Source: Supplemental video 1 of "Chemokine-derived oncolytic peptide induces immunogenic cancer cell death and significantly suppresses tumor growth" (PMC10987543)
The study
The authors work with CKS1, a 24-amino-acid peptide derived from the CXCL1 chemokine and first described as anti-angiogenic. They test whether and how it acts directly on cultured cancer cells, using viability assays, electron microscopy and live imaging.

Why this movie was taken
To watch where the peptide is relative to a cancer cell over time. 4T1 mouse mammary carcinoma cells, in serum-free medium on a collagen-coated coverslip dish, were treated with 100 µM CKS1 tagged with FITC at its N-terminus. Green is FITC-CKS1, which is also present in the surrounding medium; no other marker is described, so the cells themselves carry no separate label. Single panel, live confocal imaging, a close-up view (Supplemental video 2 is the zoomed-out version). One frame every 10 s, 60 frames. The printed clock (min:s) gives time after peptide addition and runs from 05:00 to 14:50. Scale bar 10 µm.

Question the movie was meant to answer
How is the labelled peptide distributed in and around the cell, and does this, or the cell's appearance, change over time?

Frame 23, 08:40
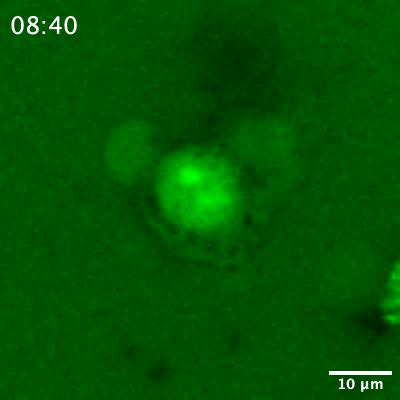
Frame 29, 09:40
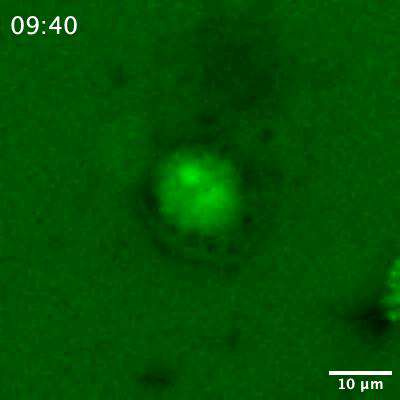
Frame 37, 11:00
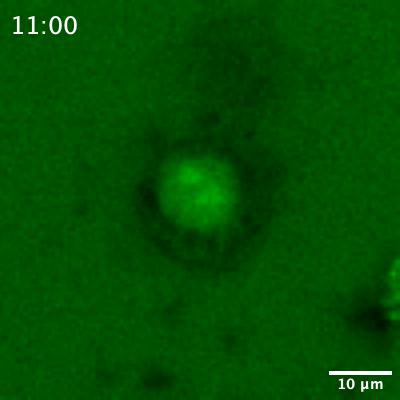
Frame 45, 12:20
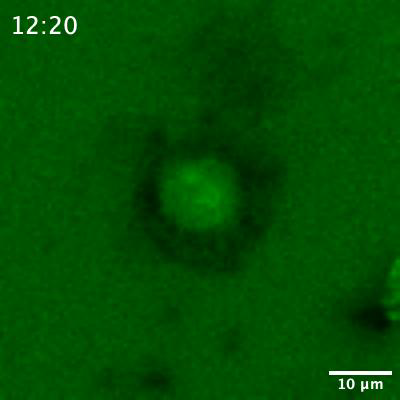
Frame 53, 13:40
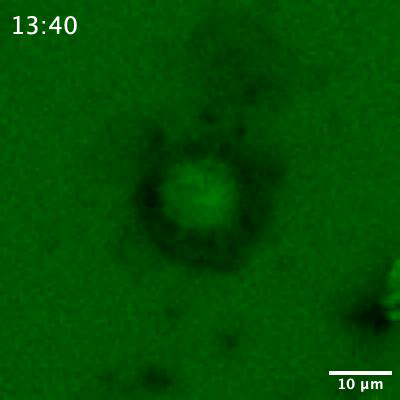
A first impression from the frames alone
Nuclear peptide signal decays although the bath supply stays constant. Seen: after peaking at over twice bath, the nucleus fades to about bath level by 14:50 while the medium stays steady and nuclear width changes little. Established: reversible binding to fixed sites in constant free peptide should hold a plateau, so simple release, as the notes suggested, does not explain a continuous fall. Inference: binding sites may be lost (RNA degraded or escaping), changed by ions entering from the medium, or occupied by competitors; alternatively bound fluorophore bleaches or quenches and exchanges slowly. The decay may therefore report post-lytic loss of nuclear material.

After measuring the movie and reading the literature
Nuclear peptide fade: bleaching not ruled out
After a glowing cell-killing peptide fills a tumour cell, its nucleus fades although the surrounding fluid stays bright; in two cells part of this drop came as the whole cell emptied, but the nucleus's extra glow faded whether or not the cell had burst, and bleaching by the microscope could explain that.

What would decide the cause cannot be done here: no second frame interval or laser dose for the same cells, no FRAP, no RNA or DNA dye. The tests that could be run came out against the first reader's preferred reading, post-lytic loss of nuclear material.

The fade itself is real. In the main cell the nucleus falls from 2.35 times bath at 07:30 to 0.98 at 14:50 while the bath is steady from 08:10. The nucleus stays in focus and shrinks only from 12.0 to 10.7 um. The cytoplasm falls as well, to about half of bath, so this is not purely a nuclear event.

The wide view of the same acquisition separates two components. First, total nuclear signal follows the emptying of the cell. Two cells kept bright contents for minutes; in both, nucleus and cytoplasm then dropped within two frames of each other (frames 29-30 and 52-54). Retaining cells (4 of 4) kept over 90% of nuclear peak after 22 frames, emptied cells (3 of 3) kept 58-76%, though light from cytoplasm above and below the nucleus makes that sorting partly circular. In CT26 cells the steepest falls coincide in 9 of 20, above the 4.8 expected but far from universal. That emptying follows membrane failure is inferred; the paper reports bleb bursting with calcein.

Second, the nuclear excess over surrounding cytoplasm fades smoothly and shows no downward break at emptying (0 of 2). After removing clipped pixels it fades at 0.09-0.20 per min in retaining cells and 0.16-0.19 in two emptied cells, with a third at 0.40-0.49; one cell slowed after emptying. In CT26, 18 of 20 nuclei fade, with no difference by cytoplasm level (p=0.27). Rates per exposure are close in the two movies, 0.027 and 0.023 per frame, which is the sign of bleaching the first reader named. It is not proof: dose and cell line differ, and two CT26 nuclei do not fade.

So the observation is confirmed and the cause is open, with bleaching of slowly exchanging dye the likeliest contributor. The argument that reversible binding in constant free peptide should plateau is sound, but it assumes no bleaching. Site loss, competition and quenching remain possible and untested.

The paper prints the faded cell in Fig. 3B at 14:00 without comment. LTX-315 loss of nuclear HMGB1-GFP and nuclear FITC-PuroA before membrane failure are the nearest outside precedents. What is new is a measurement of modest interest on seven to eight 4T1 cells and 20 CT26 nuclei.

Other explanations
Post-lytic loss of nuclear binding material (first reader's reading): about 15-20%. For: 'up' fades fastest after emptying; the paper reports released contents. Against: on unclipped pixels 'mid' fades more slowly after emptying (0.10-0.11) than before (0.16-0.17); L1, L2 and top fade while retaining contents; CT26 rates do not differ by final cytoplasm level (median 0.052 in 7 vs 0.041 in 13, p=0.27) nor correlate with cytoplasm drop (rho 0.27, p=0.25). Rupture-independent site loss or competition, beginning at first permeabilisation: about 20%; not separated from bleaching. Quenching by binding, pH or crowding: about 15% as contributor; no pH or lifetime data. Uniform bleaching of everything, including cytoplasm: under 10%; mid cytoplasm has slope 0.001 over f12-29, then falls at 0.205 bath units/min. Defocus, drift or nuclear swelling in the main cell: under 5%. The edge aggregate is stable for 14 frames then falls 126 to 71, which simple bleaching from the first exposure does not predict, though uptake could hide it.

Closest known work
PMC10987543 (source, opened) is nearest: same cell, faded panel in Fig. 3B, and blebs that burst and release cytosol. Left as new: only the measured traces, i.e. the nuclear fade, its shared break with cytoplasm in 2 cells, and the excess that ignores emptying. PMC10602061 (preprint, not opened). PMC5333355 (opened in passages): FITC-PuroA at Candida nuclei with shortened lifetime, membrane failure 25-45 min later; same two-stage order and a quenching precedent; differs in organism and no nuclear fade in passages read. PMC4823948 (opened in passages): nuclear HMGB1-GFP lost by 6 h after LTX-315; differs in marker and time scale. PMC4741498 (opened in passages): LTX-315 releases HMGB1; labelled peptide not in nucleus. PMC6338858 and PMC8167089 (abstracts only): LL-37 retained in E. coli after rinsing; nanopores before bursting in ferroptosis.

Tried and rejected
Withdrawn from my first version: that the nuclear excess fades faster after burst. Those rates used masks with up to 24% clipped pixels; with clipped pixels removed the difference vanishes or reverses in 'mid', for three ring choices. Caution: this leaves 52 of 207 pixels in main and 109 of 274 in mid, biased to the dimmer nuclear edge. Also dropped: that total nuclear brightness alone shows nuclear site loss, since subtracting perinuclear light removes the break. An unrestricted two-line fit placed the mid break at f24-25; f12-42 gives f29-30. Going against shared timing: 11 of 20 CT26 cells did not match. One CT26 object that faded before lysis was excluded as debris. Rings in moving cells (L2, top) are rough, and top has bright bodies that may not be nuclear. No literature search found this fade, but searches cover titles and abstracts only.

